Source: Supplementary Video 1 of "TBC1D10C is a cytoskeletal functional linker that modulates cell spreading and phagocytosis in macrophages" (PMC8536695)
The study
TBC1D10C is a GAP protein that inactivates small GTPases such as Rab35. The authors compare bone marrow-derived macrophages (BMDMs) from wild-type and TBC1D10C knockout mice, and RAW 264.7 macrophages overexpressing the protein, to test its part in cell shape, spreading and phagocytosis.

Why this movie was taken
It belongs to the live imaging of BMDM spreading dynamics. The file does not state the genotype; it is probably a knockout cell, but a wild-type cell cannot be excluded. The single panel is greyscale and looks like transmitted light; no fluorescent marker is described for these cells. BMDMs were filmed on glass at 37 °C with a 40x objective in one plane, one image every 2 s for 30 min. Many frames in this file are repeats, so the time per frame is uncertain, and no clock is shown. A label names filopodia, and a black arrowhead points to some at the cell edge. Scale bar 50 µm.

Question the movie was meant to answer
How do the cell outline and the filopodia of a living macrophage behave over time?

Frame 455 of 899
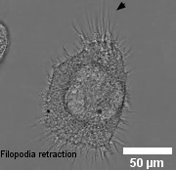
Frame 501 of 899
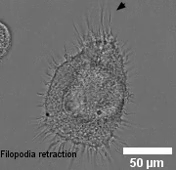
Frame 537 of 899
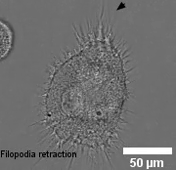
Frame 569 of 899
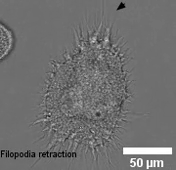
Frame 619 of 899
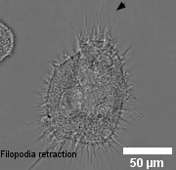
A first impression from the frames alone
Cell contents shift away from the arrowhead inside a nearly fixed footprint. Seen: from about 437-455 to the end, the dark inclusion moves away from the arrowhead by roughly 10 µm on the printed scale. The flank granule slides the same way along the edge by about 5 µm. The round nucleus-like area moves several µm away from the arrowhead and toward the neighbour-facing flank. The inclusion and the round area also move apart, so this is not stage drift or rigid translation. Earlier the inclusion moved slightly the opposite way. Inference: internal repositioning may accompany a change of polarity that the outline does not show. The notes treat these objects as stationary markers of focus.

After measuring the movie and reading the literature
Contents drift inside a barely moving macrophage
In one filmed normal macrophage, a dark inclusion, an edge granule and the probable nucleus slowly shifted by about 5-10 µm on the printed scale, on different paths and with different timing, while the outline changed by only a few µm.

This is one cell without labels. The first reader's movement is real for three of three objects, firmly for two, but the suggested meaning could not be tested.

The dark inclusion first drifted about 4 px toward the arrowhead (frames 241-481), then 9-10 px away, mostly between 480 and 750. The flank granule slid about 5 px the same way and stopped near frame 600. The nucleus-like ring moved about 5.5 px left and 6 px down when outlines of similar look are compared. One pixel is 1.04 µm on the printed bar, but that bar makes the cell more than ten times larger than the spread areas plotted in Figure 1b, so trust proportions more than microns.

Image drift does not explain this. The bottom margin moved 2-4 px opposite to the inclusion, and left and right margins both moved inward. The arrowhead-side margin stayed put until the very end, so it did not drag the contents. Focus is a partial problem. The inclusion has no significant step along its path at eight sharpness changes, but it has one sideways step at 317, before the window. The granule steps at 317, 751 and 857, though not at 501 or 599, which bracket its main slide. The nucleus turns from a bright lens into a thin ring near 501, so its early shift is partly optical and a slow focus effect is not excluded.

A hidden change of polarity remains possible but unsupported. All three objects share a component away from the arrowhead, and two start together. Yet their paths and end times differ, the bright thick area drifts the other way, and the cell does not migrate during the film. Inclusion movement did not follow any of five margin bands, in a low-powered test. The simplest account is loosely coupled repositioning of nucleus and organelles in a slightly contracting cell; the mechanism is inference.

The supplement names Movie 1 as wild type, and Figure 2d appears to show this cell as BMDM WT. The finding therefore says nothing about loss of TBC1D10C. Movie 2 cannot serve as a repeat because its outline retracts. The paper analyses area and filopodia only. Nuclear movement within a cell is known in patterned glioma cells, the nearest case, and in fibroblasts; phagosomes are known to move in macrophages. This is an ordinary new case. Nuclear and centrosome labels, a z-stack and a longer film would decide whether it precedes a turn.

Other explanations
1. Coordinated change of polarity hidden by the outline (about 12%). For: shared component in 3 of 3 objects and a similar onset for two. Against: different paths and end times, earlier motion of the inclusion the other way, no migration in the film. Its needed test, a centrosome or front marker, cannot be run here.
2. Focus or viewing effect as main cause (about 15%; highest for the nucleus). For: repeated sharpness changes, a blurred stretch 752-856 (interior sharpness 70 against about 84), granule steps at three jumps, and a lens-to-ring change of the nucleus across about 501. Against: inclusion dy has no significant step at any of 8 jump times, and the granule has none at 501 or 599. Slow focus drift is not excluded for the nucleus.
3. Stage drift or whole-cell rotation (about 3%). Against: the bottom margin and the inclusion move oppositely, left and right margins both move inward, and objects separate. There is no fixed debris in this field.
4. Drag by the retreating arrowhead-side margin (about 5%). Against: the top margin does not retreat until the last block, after most of the movement.
5. Other or mixed causes (about 5%).

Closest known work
Nearest: PMC3972233 (opened, passages). Nuclei of C6 glioma cells on fibronectin stripes move at about 29 µm/h; this is analysed apart from cell movement and depends on dynein. Same: the nucleus moves within the cell. Differs: tumour cells forced into stripes, oscillating over larger distances.
PMC9120458 (opened, passages): LPA-stimulated wound-edge fibroblasts move the nucleus rearward by dorsal actin cables. Same: nucleus moves away from one edge. Differs: stimulated polarising fibroblasts with a centrosome label.
PMC9512794 (opened, passages): macrophage phagosomes travel toward the nucleus at up to 0.1 µm/s. Same: an inclusion moves inside a macrophage. Differs: here much slower and not toward the nucleus.
PMC4079688 (abstract only): correction to the glioma paper; no nucleus-centroid coupling in C6 cells.
Left as new: only the combination, in one unstimulated macrophage, of separate inclusion, granule and probable nuclear shifts. Title-and-abstract searches did not find it, which is weak evidence of absence.

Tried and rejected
Temporal-variance segmentation included filopodia. The polar outline fits the lower-left edge poorly, so its area (about 8080 to 7600-7860 px²) is only supporting. Patch flow under-recovered known motion. A before/after comparison at jumps mixed drift with steps and was replaced by a discontinuity fit with placebo frames. Margin bands with line jumps were set aside: right y 82-92, bottom x 88-94, top x 104-110. Bottom x 98-104 went 146 to 141 in one comparison but 143.2 to 142.9 by thirds, so is unreliable. My first report said that the top edge retreats by 1-2 px and that the inclusion had no step at any jump; a check narrows both. The kept frames all differ; repeats among the skipped frames do not affect tracks.

